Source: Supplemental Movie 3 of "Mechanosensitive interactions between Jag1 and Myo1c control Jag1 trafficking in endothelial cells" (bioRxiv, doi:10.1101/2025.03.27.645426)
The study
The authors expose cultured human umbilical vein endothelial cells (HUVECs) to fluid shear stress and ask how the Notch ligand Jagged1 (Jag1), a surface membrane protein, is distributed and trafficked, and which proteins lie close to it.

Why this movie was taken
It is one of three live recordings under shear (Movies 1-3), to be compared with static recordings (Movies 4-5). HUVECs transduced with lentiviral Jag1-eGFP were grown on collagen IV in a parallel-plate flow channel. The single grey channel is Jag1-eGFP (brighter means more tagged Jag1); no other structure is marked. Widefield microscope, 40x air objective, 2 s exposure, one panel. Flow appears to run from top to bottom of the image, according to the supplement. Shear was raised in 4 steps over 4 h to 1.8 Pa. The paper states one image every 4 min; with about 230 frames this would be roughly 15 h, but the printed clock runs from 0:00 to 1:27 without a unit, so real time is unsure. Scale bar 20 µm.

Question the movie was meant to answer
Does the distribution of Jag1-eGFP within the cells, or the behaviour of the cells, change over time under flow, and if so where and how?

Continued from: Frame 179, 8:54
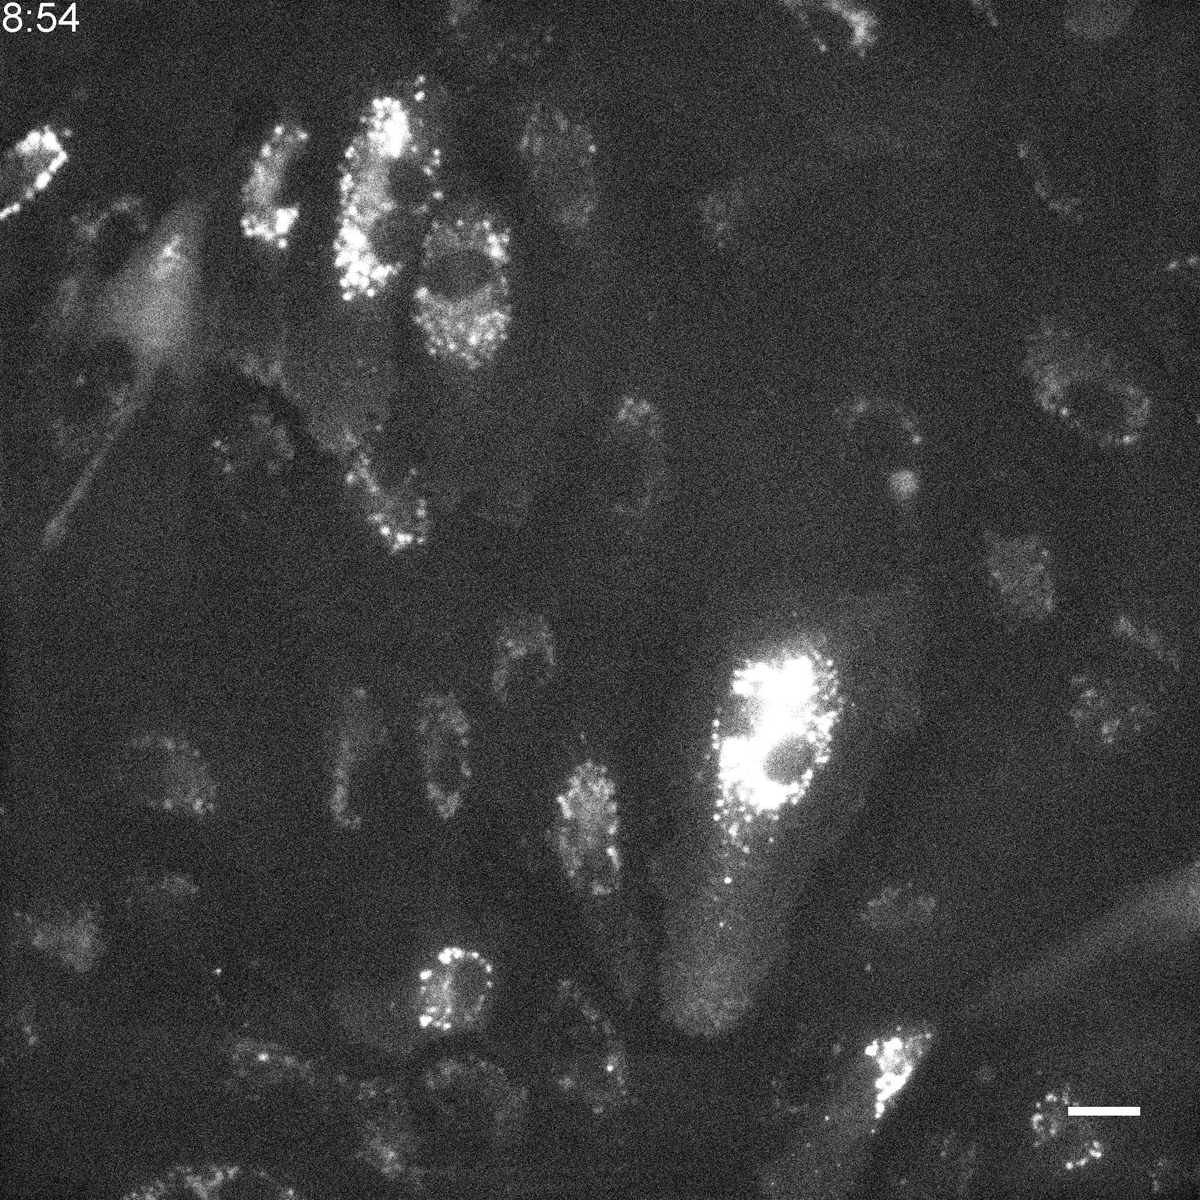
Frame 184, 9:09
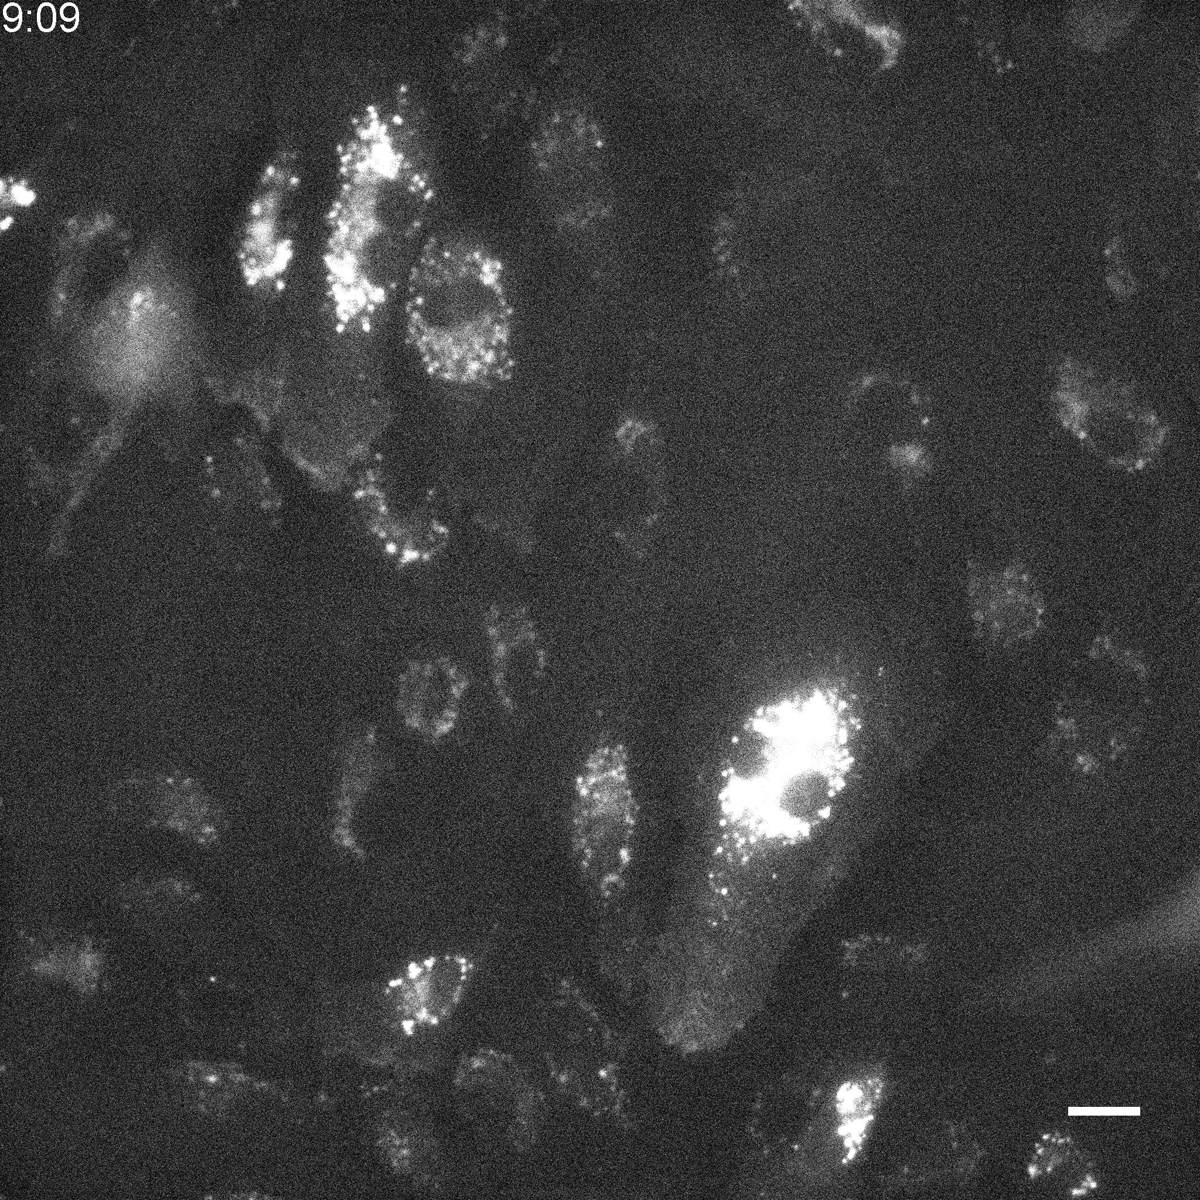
The central endothelial cell keeps migrating downstream, but its contents now outpace its front. Both nuclei shift about 10 µm and the upstream edge of the Jag1 vesicle mass about 13 µm, against about 5 µm at the front, consistent with the rear catching up after protrusion. The puncta file shortens toward the nuclei. Retrograde transport could do this, but so could the nuclei moving into it.

The forked upper-left cell shows similar catch-up: its body moves about 13 µm and its upstream end draws in while the branch tip barely moves, so the branch probably stays anchored for now. The brightest top cell carries its vesicles about 9 µm downstream, with a broad, faint sheet, probably its own, advancing ahead without a strong Jag1 cap.

One dim neighbour instead moves about 17 µm upstream as its vesicle ring rounds up; reversal or early division are both possible. A second opposes flow too: the vesicle arc upstream-right of the central cell and the rounded Jag1 body behind it travel upstream together, about 8-10 µm, so the body probably belongs to that cell's trailing pool. The smaller lower cell, upstream-going earlier, now moves mainly across the flow.

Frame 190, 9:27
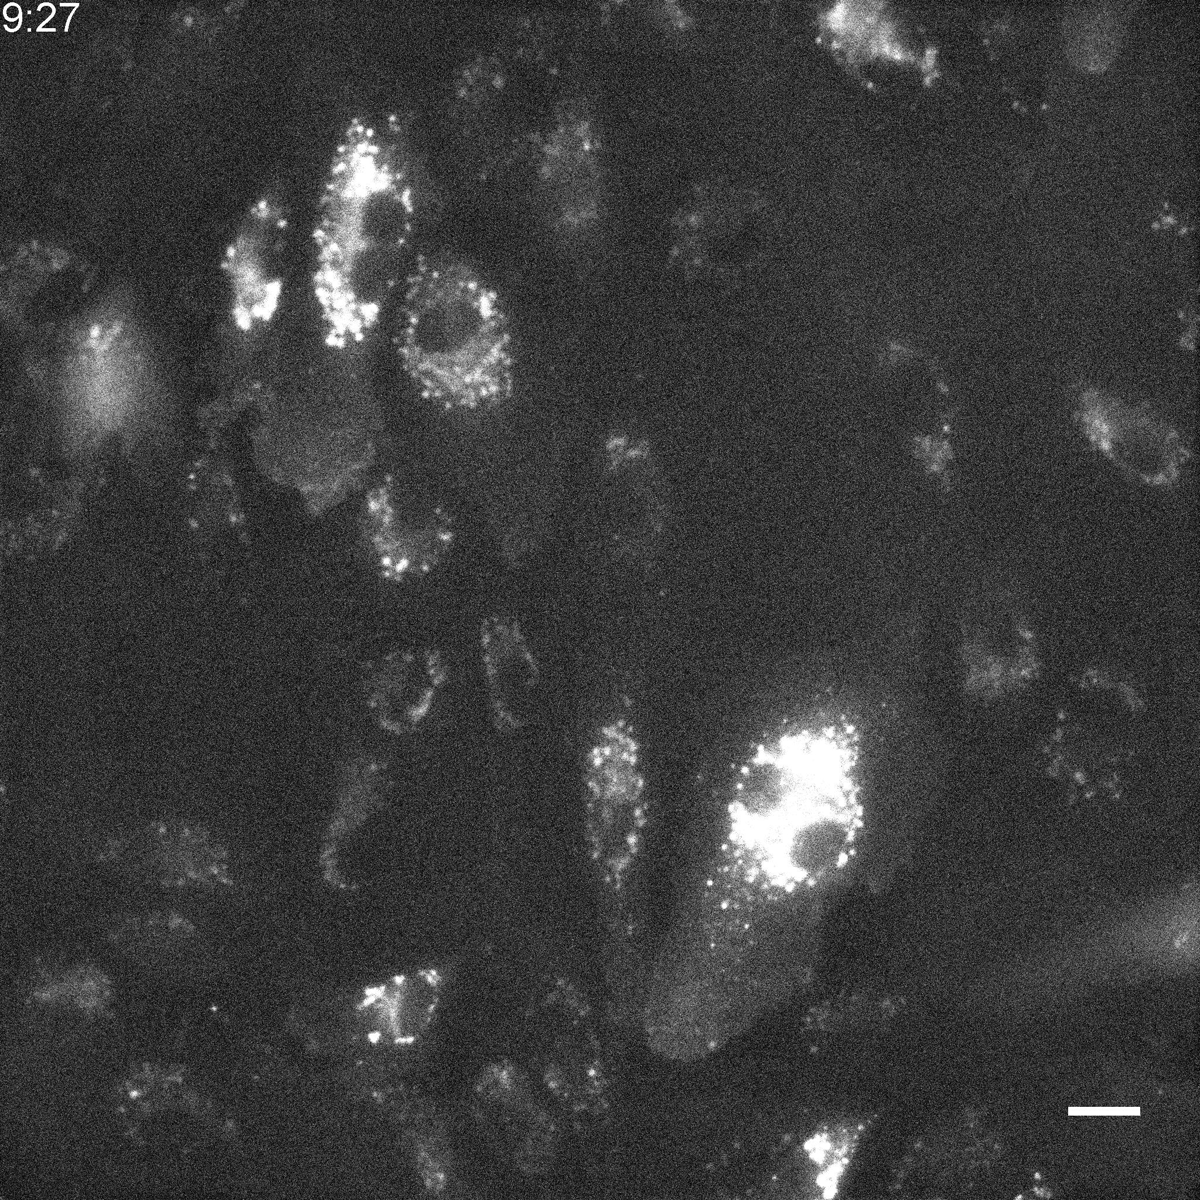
The central endothelial cell carries its contents toward an almost stationary front. Its clearer nucleus advances about 15 µm downstream, its other nucleus and the upstream edge of the Jag1 vesicle mass about 10 µm, and its front only about 2 µm. Meanwhile its downstream flank spreads into an angular lobe by 9:24, so protrusion may be shifting sideways. Fine Jag1 puncta persist between nuclei and front and scatter across the sheet, so they were not being cleared as the file shortened; the front still lacks a strong Jag1 cap.

The forked upper-left cell moves about 14 µm obliquely downstream as its long branch disappears, so any anchorage there was brief. The upstream-going cell beyond the central one keeps its direction: its vesicle arc gains about 8 µm upstream while the Jag1 body at its rear loosens into puncta and swings toward the arc, as if the trailing pool were rejoining the nucleus.

The smaller lower cell moves mainly across the flow, its Jag1 compartments now bar-like, perhaps clustered or tubular endosomes. The slender cell beside the central one shifts about 5 µm upstream, so shear still biases rather than dictates direction.

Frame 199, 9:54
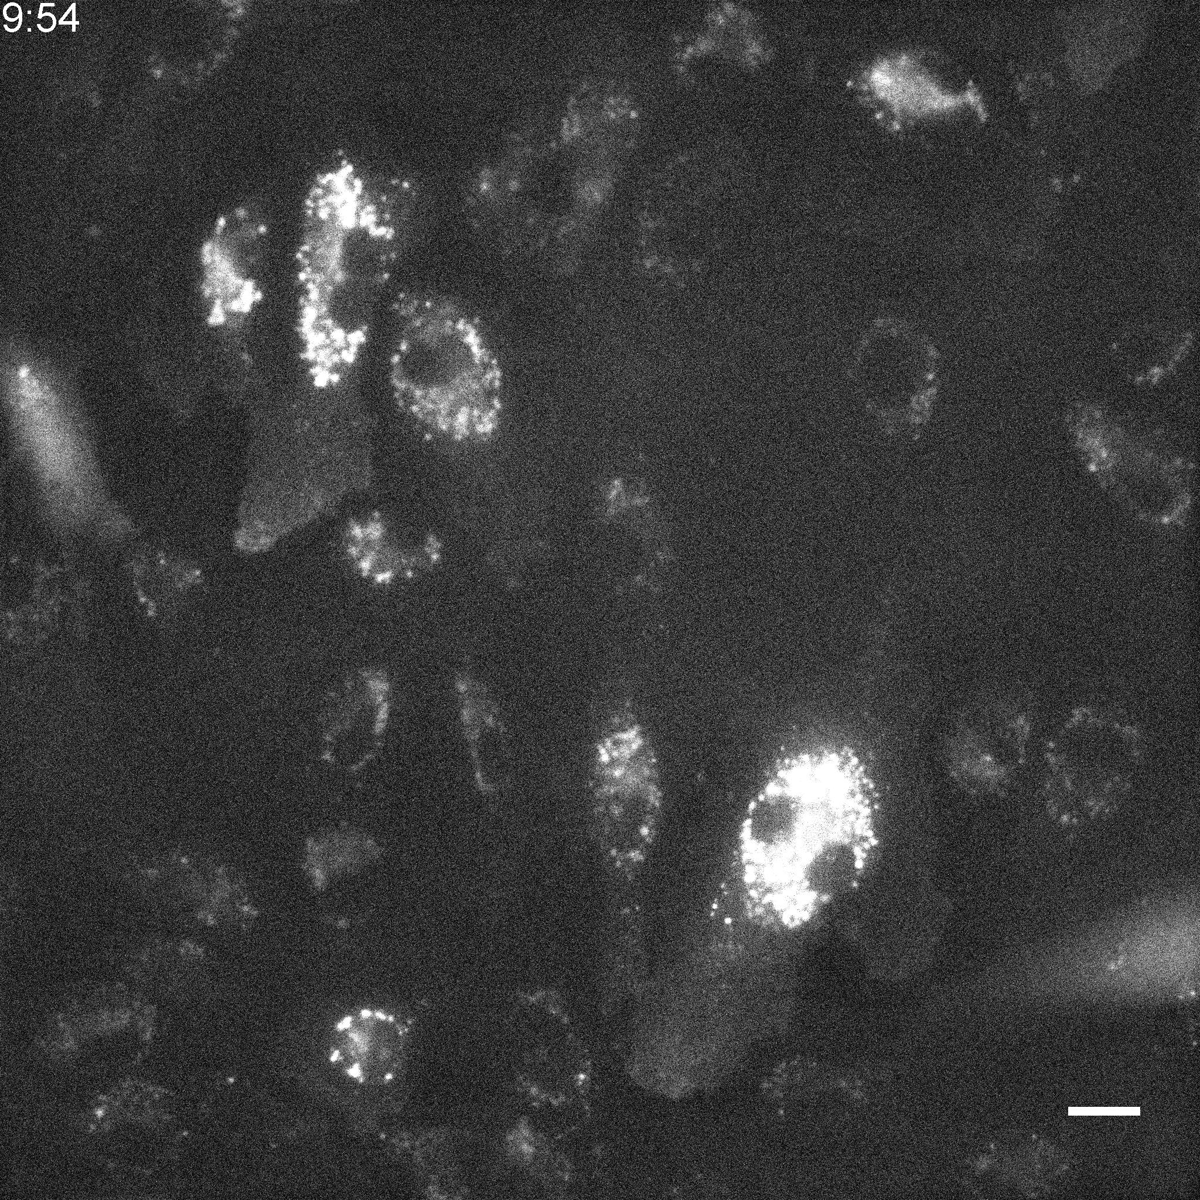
The central endothelial cell resumes protrusion after its contents caught up, which fits alternating front extension and body advance. Its front gains about 10 µm, its nuclei about 9 and 5 µm. A faint second lobe beside it, probably its own, reaches about 25 µm downstream. Most Jag1 puncta ahead of the nuclei disappear into the compact perinuclear mass; inward transport or the mass overtaking them could explain this. Neither front forms a strong Jag1 cap.

The brightest top cell carries its vesicles about 11 µm downstream. Its ragged front smooths by 9:48, then skews into an oblique corner with only slight Jag1 brightening, probably as protrusion concentrates there. Two dark ovals suggest it is also binucleate.

The smaller lower cell turns obliquely downstream, about 14 µm, as its Jag1 bars resolve into large puncta ringing the nucleus, favouring clustered endosomes over stable tubules. In the upstream-going cell, the trailing Jag1 body closes the arc into a complete perinuclear ring while the ring gains about 8 µm upstream, so the body was its rear vesicle pool, drawn back to the nucleus.

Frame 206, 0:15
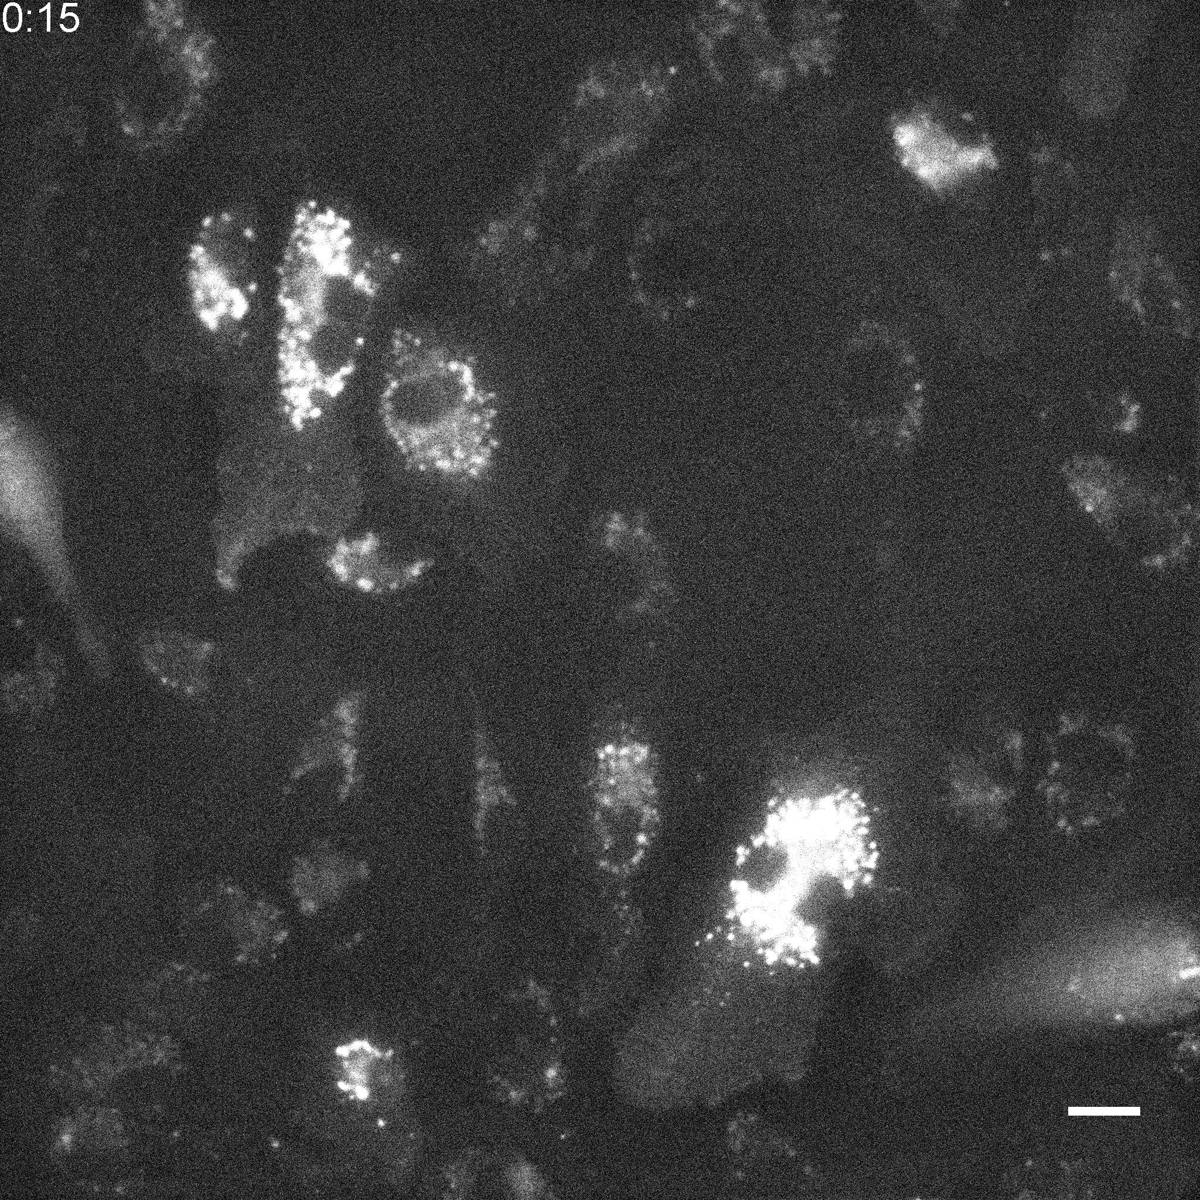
The brightest top endothelial cell keeps moving downstream while it reshapes its front, perhaps because a neighbour stands in its way. Its vesicles advance about 12 µm. The oblique corner flattens into a broad, dimmer edge by 0:06, then narrows into a Jag1-bright point as the edge beside it curves inward around the neighbour. The signal therefore again follows front shape and probably reflects folded or thicker membrane rather than a stable cap.

The central cell returns to catch-up: its nuclei advance about 12 and 8 µm and its vesicle mass about 10 µm, while its front broadens but gains only about 3 µm. Fine Jag1 puncta lie ahead of the mass again, so they were not permanently cleared.

The blurred cell at left thrusts a thin process about 38 µm downstream. The smaller lower cell's vesicle ring contracts into an arc on one side, showing its endosomes regroup quickly.

The clock passed from 9:57 to 0:00, so this is probably 10:15, at 3 min per frame.

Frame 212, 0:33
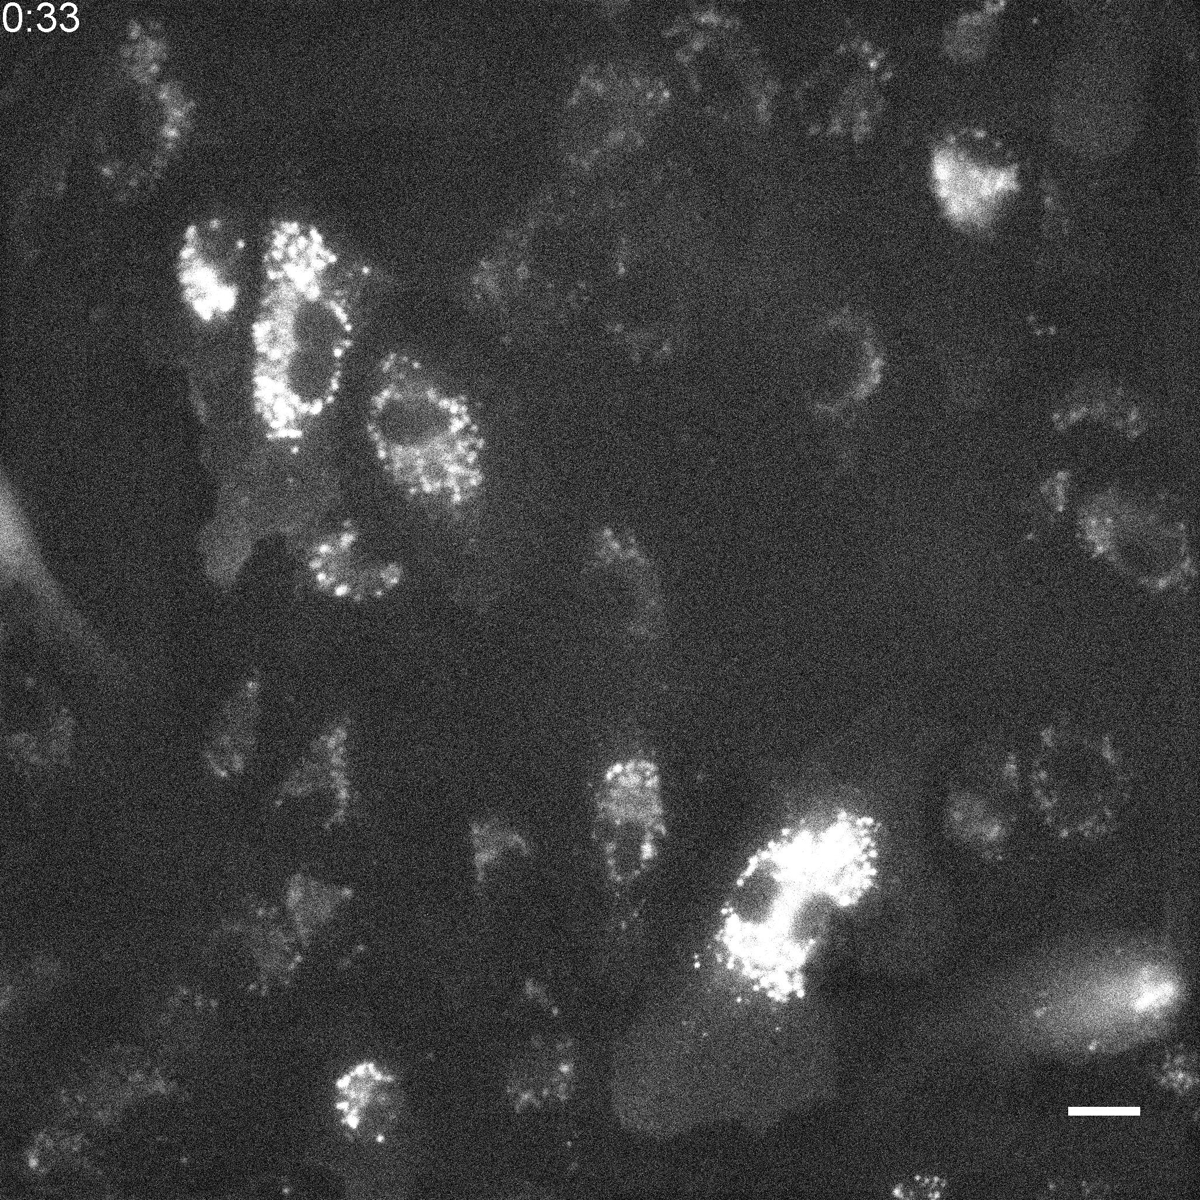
The binucleate central endothelial cell now advances front and contents together: its broad sheet gains about 8 µm downstream, its nuclei about 9 and 7 µm, and its vesicle mass 7-9 µm. Its front rounds and widens without a strong Jag1 cap, suggesting protrusion and rear contraction are briefly balanced.

The brightest top cell instead holds its tip while its nuclei move about 7 µm downstream and about as far sideways. Its pointed corner swells into a blunt lobe and loses much of its Jag1 accent, again favouring folded membrane over a stable domain. Its nuclei now press together, supporting binucleation.

Among dim neighbours, one draws in an upstream tail by about 30 µm and becomes compact, as expected of rear retraction. Another lengthens and travels about 25 µm obliquely downstream, while a ring-shaped vesicle pool moves about 12 µm obliquely upstream. The flow bias therefore remains incomplete, and most Jag1 stays perinuclear.

